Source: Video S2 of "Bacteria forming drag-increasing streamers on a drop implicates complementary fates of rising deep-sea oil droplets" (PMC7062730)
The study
The authors pin crude oil microdroplets between the top and bottom walls of a 100 µm deep microfluidic channel and pump a suspension of bacteria past them, to mimic a droplet rising through a microbe-rich layer of the deep sea. They film the oil-water interface for hours to days and also measure the flow around droplets.

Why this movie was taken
It belongs to the experiment with several pinned droplets in one channel. The oil is a Macondo surrogate crude with 0.1% v/v of the dispersant 9500A; the listed droplet size is about 250 µm. The bacteria are Pseudomonas sp. (strain P62), grown in nutrient broth to an OD600 of 0.56. Transmitted-light microscopy (DIC, 20x), no fluorescent marker; the large dark disc is an oil droplet. Single panel. Flow is downward in the matching figure. The printed clock runs from 0 to 20 h 40 min, about 4 min per distinct frame; whether its zero is first exposure to bacteria is not stated. The scale bar is probably 100 µm, as in the matching figure.

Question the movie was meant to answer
What, if anything, happens at and around a pinned oil droplet over many hours in flowing bacterial suspension when other droplets are in the same channel?

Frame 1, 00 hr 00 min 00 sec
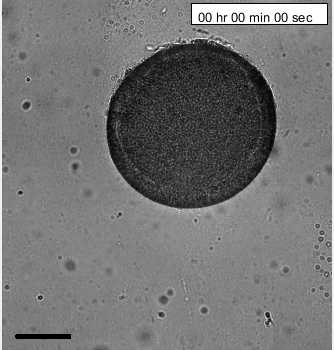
Three parts interact here: a crude oil droplet pinned between the channel walls, the nutrient water flowing past it, and the Pseudomonas cells that water carries. The dispersant's surfactants lower the tension of the oil-water interface and can change how readily cells stick to it. Flow supplies cells and nutrients, and it also shears the interface. Pseudomonas are motile rods a few micrometres long; those that reach the oil can adsorb, divide and secrete extracellular polymeric substances (EPS), a sticky matrix of polysaccharide, protein and DNA. In other flow systems, shear draws such matrix into streamers, viscous threads trailing downstream that catch more cells. The experiment asks whether that happens on oil when neighbouring droplets share the stream.

The interface is probably already colonised on its upstream side, if flow runs downward as in the matching figure. Ragged flakes and short filaments cling to that face, where oncoming flow delivers material, while the flanks and rear are nearly smooth and no thread is attached there. A faint flow-aligned streak lies about 130 µm behind the oil and could be a remnant of an earlier streamer. The flakes could be cell-EPS aggregates or trapped debris, and clock zero may not be first exposure. The near-circular outline shows interfacial tension still dominating the droplet's shape. The small round bodies around it are probably oil microdroplets, some stuck to the walls.

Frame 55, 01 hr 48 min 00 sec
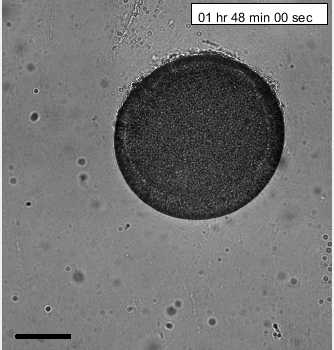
The bacteria and their secretions probably build a first streamer here and then lose it. A thin thread trails from the droplet's rear by 8 min, carries denser clumps by 36 min, and reaches roughly 130 µm by 56 min if the bar is 100 µm. At 1 h 04 min extra clumps sit at its root; by 1 h 08 min the whole thread is gone. Shear probably draws EPS and cells off the interface into the wake, where the thread snags more cells until drag exceeds its strength or its attachment. Loss of root, clumps and tip within one four-minute step fits tearing off better than slow drift out of focus. On pinned droplets in a similar device, Alcanivorax streamers also formed within 30 min and failed to stay attached (PMC6760120). The thread's direction supports the upstream/downstream reading.

Material on the upstream face outlasts the thread: granular aggregates thicken on both shoulders while the rear stays clean. That fits cell capture and growth with flow pushing the deposit around the sides, though these frames cannot separate growth from deposition. Upstream, a new strand threads through the small round bodies, perhaps a streamer from a neighbouring droplet. The droplet keeps its size and stays pinned, shifting only with the wall-bound particles.

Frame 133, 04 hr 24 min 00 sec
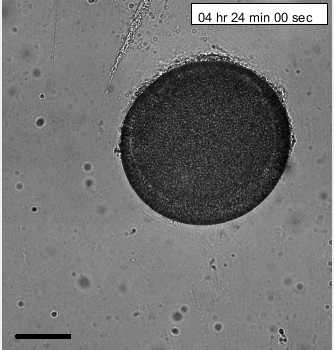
The bacteria and their matrix keep building on the oil's upstream face, and deposit now reaches the flanks. The mat across the front is thicker and more continuous. A clump appears on one flank by 2 h 12 min and creeps about 20 µm rearward, another sits on the opposite flank by 4 h, and a small rough patch then marks the rear margin. This fits shear slowly sliding aggregates over a mobile oil-water interface, though local capture or growth could add to it. The front margin also looks slightly flattened, either because the mat pushes on the oil or because it hides the edge.

A second thin thread grows in the wake from about 2 h and breaks between 2 h 20 min and 2 h 24 min. Its dense outer part curls up where it lay and stays among the wall-bound particles, so this remnant lost its tension and stuck to a wall. The droplet's own streamers therefore remain short-lived.

The upstream strand instead lasts, thickening and extending about 70 µm past the wall-bound bodies and slanting around the droplet. At 4 h 08 min a hair-thin filament runs from its tip almost to the flank clump, but it is gone four minutes later, so the first link between strand and oil is probably too weak to hold. A second, finer upstream strand appears farther to the side by about 3 h 30 min. This strengthens the streamer reading, but the anchors are out of view.

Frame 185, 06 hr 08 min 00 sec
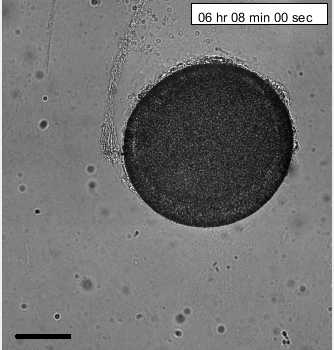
The neighbour's probable streamer reaches this droplet and takes hold, so the two are apparently becoming linked by matrix. A hair-thin filament at its tip extends nearly to the flank clump at 4 h 48 min, is lost by 4 h 52 min, and touches the clump at 5 h 16 min. From then the link holds, and granular deposit already coats the interface just downstream of it by about 5 h 30 min. Probably the sticky EPS snagged there and passes cells and matrix onto the oil, though material sliding from the front could contribute.

At 5 h 44 min a broad brush of fine filaments appears on the strand within one four-minute step, then slides down against the clump by 6 h 08 min. That is too fast for division; an aggregate carried down the strand or caught from the flow, or a recoiling filament, could produce it. In other systems, flocs that stick to an obstacle are drawn into streamers within seconds (PMC4538384). The strand's dense end has advanced roughly 120 µm over the interval. A second thin upstream strand also extends slightly.

The droplet's own rear sheds again: a whole clump appears there between 4 h 36 min and 4 h 40 min, grows a short tail by 4 h 56 min and is gone by 5 h 08 min. Its sudden arrival fits a captured or sliding aggregate rather than growth in place. The front mat persists.

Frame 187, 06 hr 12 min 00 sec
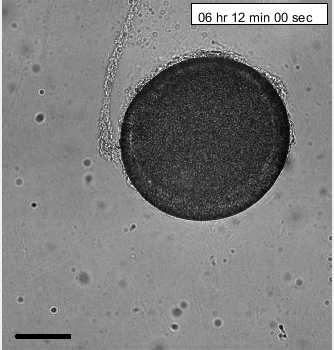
The neighbour's probable streamer keeps its hold on the droplet's flank, so the link between them survives this four-minute step. Allowing for the shift shared by the droplet and wall-bound particles, the strand's frayed end has crept only about 10 µm downstream. Its filaments now look more like a continuous granular band, with a short bridge reaching the oil just behind the flank clump. That fits sticky EPS filaments bundling and gripping the interface while flow pulls on them, though a slight focus change could also make the strand and front mat look denser, so I would not infer rapid growth.

The deposit just downstream of the contact is thinner and lies slightly farther rearward, probably because shear is sliding or stripping part of it along the mobile interface. The rear stays clean. The second thin upstream strand is no longer clear; it may have detached or left focus. The droplet keeps its size and outline, so the attachment is not yet visibly deforming the oil.

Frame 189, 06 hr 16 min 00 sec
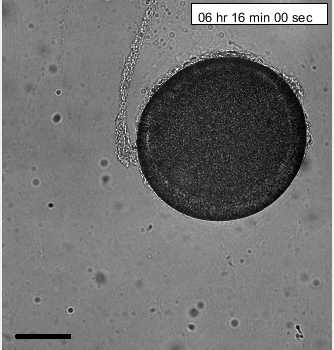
The neighbour's probable streamer is still being drawn out by the flow while it holds the droplet's flank. Measured against the wall-bound particles, its free end creeps another 10-15 µm downstream and tapers toward the oil, from a blunt brush to a narrower tip. The strand above it keeps its path, and the short granular bridge to the interface remains. This fits a viscoelastic cell-EPS band yielding slowly under drag, with filaments gathering together near the contact. Four minutes is too short for division to explain much of it, though captured cells could add to the tip.

The droplet and the wall-bound particles shift sideways together by about 30 µm, so this is movement of the field, not the streamer dragging the oil off its pinning site. The droplet's outline is unchanged, and the front mat and the deposit behind the contact persist with little change. The rear still carries no thread. The matrix link therefore holds without visibly distorting the interface.

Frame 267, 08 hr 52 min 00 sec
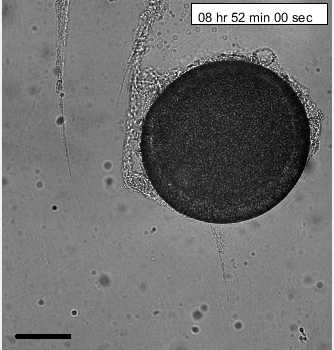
The neighbour's probable streamer is fusing with the droplet's own biofilm, so a narrow contact becomes a broad attachment along the flank. Its end slides about 35-40 µm downstream relative to the wall-bound particles, mostly in the first half hour. Matrix on the upstream shoulder lifts off the oil by 6 h 52 min, stands up as a pillar by 7 h 04 min and meets the strand by 7 h 12 min. This took about 20 min, so it is probably existing mat peeling and folding rather than growing. Granular matrix then fills much of the gap by 8 h, where the narrowed passage probably traps passing cells and EPS, with division now able to contribute. The strand upstream also thickens.

The opposite flank gains a thicker, rearward-spread deposit, consistent with sliding plus capture, and a matrix loop lifts off the front by 8 h 28 min. A rear thread, present by 8 h 16 min, reaches roughly 100 µm. The second fine upstream strand is visible again along its earlier path from about 6 h 40 min, so it had probably only left focus. It grows into a tapering bundle that bypasses this oil. The droplet keeps its size and stays pinned, so neither appreciable oil loss nor detachment is evident.

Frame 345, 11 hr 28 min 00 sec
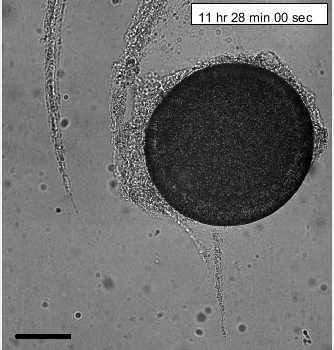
The bacteria and their matrix now sustain a tail in the droplet's wake, where the earlier threads vanished quickly. The rear thread roughly doubles to about 190 µm, if the bar is 100 µm, gaining most of that length by about 10 h and then thickening. From about 10 h 20 min the flank biofilm also sheds a strand, which curves around the rear and meets, or nearly meets, this thread by 11 h 28 min. Flow closing behind the oil probably draws both into one wake, and the larger flank biofilm may give the tail a steadier supply of cells and EPS.

That flank mat thickens from roughly 35 to 55 µm. Outer filaments from the upstream strand have joined it, enclosing a slot of clear medium. The bypassing streamer lengthens by about 60 µm, thickens and bows outward, perhaps because the growing biofilm diverts flow. Matrix partly fills the front loop. The oil keeps its size and stays pinned.

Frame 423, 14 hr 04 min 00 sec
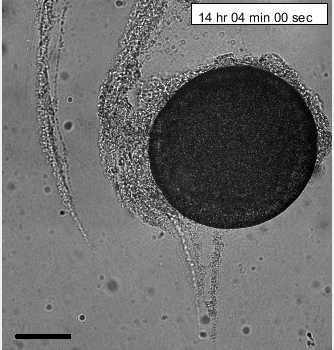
The biofilm bridging the neighbour's probable streamer and this droplet is now a single thick mass. On the flank it widens steadily from about 55 to 90 µm, if the bar is 100 µm, and matrix closes most of the clear slot, leaving a small pocket of medium. Division probably contributes over these hours, but the upstream strand thickens too, so delivery and capture of cells likely continue. The front mat thickens only modestly, and the opposite flank's deposit stays near 25 µm until about 13 h 20 min, when its outer margin reaches the edge of view. That contrast suggests the streamer feeds this side.

In the wake, the flank biofilm's strand lengthens by roughly 90 µm and thickens. It runs beside the rear thread, with granular matrix partly filling the gap, and their meeting point moves downstream. Shear probably draws out both while sticky EPS joins them.

The bypassing streamer's tip advances about 60 µm. Its main bundle shifts outward, leaving a finer inner strand separated along part of its length, consistent with flow diverted around the swelling flank. The oil stays pinned, with no measurable loss of size.

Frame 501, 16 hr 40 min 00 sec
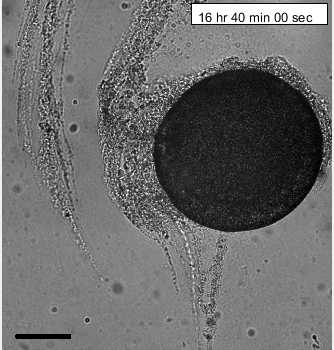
The flank biofilm is now consolidating more than widening, while the streamers keep lengthening. Its thickness rises only from about 90 to 95 µm, if the bar is 100 µm, whereas matrix gradually fills the enclosed medium pocket. Probably the streamer and shoulder mat no longer leave a sheltered gap for rapid capture, and shear limits outward growth; local nutrient depletion is possible but untested.

That mat also feeds a third wake strand, clear by 15 h 48 min and reaching roughly 100 µm. It fits shear drawing EPS and cells off the mat's trailing edge. The older rear thread leans toward the flank strand, and denser matrix bridges them, so the wake is becoming a connected web.

Farther to the side, the bypassing streamer gains roughly 55 µm and thickens along its outer side. A new multistranded streamer arrives beside it from upstream, consistent with continuing supply from other colonised surfaces. The oil's size, outline and pinning remain essentially unchanged.

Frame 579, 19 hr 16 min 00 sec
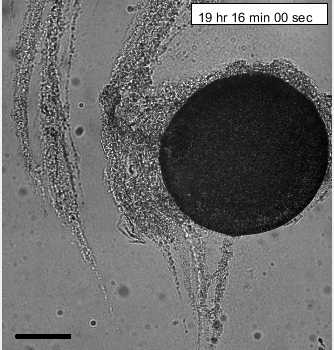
The biofilm now spreads mainly along the flow, and the opposite flank finally joins in. Its widest part lies at the edge of view, but its visible rear end, nearly static for hours, creeps rearward over the oil from about 17 h 30 min, and thin flakes reach the rear quarter by 19 h 16 min. This fits shear sliding matrix along the interface, with local capture possible.

The neighbour-fed flank mat stays near 100 µm thick, apart from a slight bulge low on its outer side. Its margin becomes lumpier and a thin flap peels from its trailing edge, supporting a shear limit on outward growth. In the wake, the third strand gains little firm length, with only faint pieces beyond its tip, while matrix thickens and cross-links the others.

The bypassing streamer extends about 50 µm. Its new companion lengthens faster, thickens and apparently fuses with it, probably by the same sticky EPS contact. The droplet keeps its size and pinning, but its rear forms a blunt corner where the thread attaches. That corner has not moved downstream relative to the wall-bound particles, while the mat-covered rear quarter beside it has flattened very slightly. A stiffening interfacial film therefore fits at least as well as a pull from the thread.

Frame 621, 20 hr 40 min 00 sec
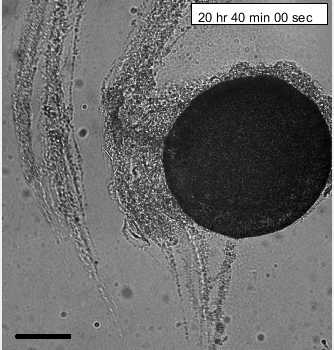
The neighbour-fed flank mat has nearly stopped moving while the free streamers are still drawn out. It stays near 100 µm thick, and its margin creeps downstream by no more than about 1 µm per hour, so it now behaves more like a set gel than a flowing film; shear probably still caps its outward growth. The bypassing streamer and its companion each lengthen by very roughly 40 µm, though the faint tips drift in and out of focus. The third wake strand keeps its firm length, with a gap of some 35 µm before the loose pieces beyond it. A short filament beside it at 20 h is free by 20 h 16 min and gone by 20 h 28 min, so the mat's trailing edge sheds as well as feeds the wake.

On the opposite flank, whose widest part has left the view, the flakes near the rear look thinner, so shear may be pressing them against the oil or stripping them.

The oil's front margin lies another 2-3 µm back on the side of the flank mat, close to the measuring limit. The matrix may be pushing or stiffening the interface, or hiding its edge. The rear keeps its corner at the thread without moving downstream. Clear oil loss is not visible; the lasting change is an attached streamer network, which would be expected to add drag.

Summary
Flow brings bacteria to a pinned oil droplet, cells and probably EPS stick to its upstream face, and shear draws this material downstream into streamers. At 0 h only ragged flakes cover the front. A rear thread appears by 8 min, reaches about 130 µm and is lost by 1 h 08 min; later threads also break or detach. A streamer from upstream sends hair-thin filaments toward the flank, nearly reaching it briefly at 4 h 08 min and 4 h 48 min, and takes hold from 5 h 16 min; a broad brush of filaments binds there by 6 h 08 min. The droplet's own shoulder mat lifts off and joins the strand at 7 h 12 min, and the two are broadly fused by 8 h 52 min. Capture, and over these hours probably division, thicken this flank mass to about 90 µm by 14 h 04 min. A rear thread now persists, reaching about 190 µm, and is joined by strands shed from the flank. After 14 h the mass widens little, to about 100 µm, and its margin slows from about 2 µm per hour to 1 µm per hour or less, while wake strands cross-link and the bypassing streamers lengthen and apparently merge. The oil stays pinned and shows no measurable size loss through 20 h 40 min.

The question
Bacterial aggregates colonise the droplet and shear draws out streamers. One arriving from upstream links to it, building a thick, one-sided biofilm and a lasting wake network. The frames at 0 h, 5 h 16 min, 6 h 08 min, 8 h 52 min, 14 h 04 min and 20 h 40 min show this sequence. The authors' description of the video says the streamer is attached to an upstream droplet, although that anchor is out of view. In their single-droplet Pseudomonas movie (Video S3) matrix builds on both flanks, so the one-sidedness here fits a neighbour's contribution, but the droplets and conditions are not matched and neither movie is a cell-free control. The opposite flank drifts partly out of view after about 13 h. EPS is unlabelled. Oil degradation and drag are not measured, so an unchanged outline does not exclude slow consumption, and increased drag remains an expectation. By the bar the droplet is about 300 µm across, against about 250 µm listed, so all lengths may be somewhat too large.

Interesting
1. The flank mass nearly stops widening at about 100 µm and almost stops creeping, while free strands keep lengthening. Shear may cap outward growth and the matrix may stiffen, though nutrient limitation or the similar channel depth could contribute. The plateau is fairly certain; its cause is not. Vary flow rate, nutrients and depth separately, with live/dead staining.

2. A rear thread becomes persistent (from about 8 h 16 min) only after the foreign streamer has joined the shoulder mat (7 h 12 min). The larger mat may supply or anchor it, or the matrix may simply mature. Confidence is low to moderate, from one droplet. Cut the upstream streamer with a laser, or label upstream cells and follow them into the wake.

3. The front margin retreats by about 8 µm over the movie, roughly 4 µm of it after 14 h 04 min, while the rear moves back only about 3 µm in all and not measurably after 14 h. By about 17-18 h the rear has a blunt corner at the thread, beside a mat-covered quarter that flattens slightly. A stiffened interfacial film explains this better than the thread pulling the rear outward. Confidence is low, because matrix may hide the front edge and the shifts are near the measuring limit. Use confocal imaging of stained oil and EPS, and stop the flow to test for recoil.

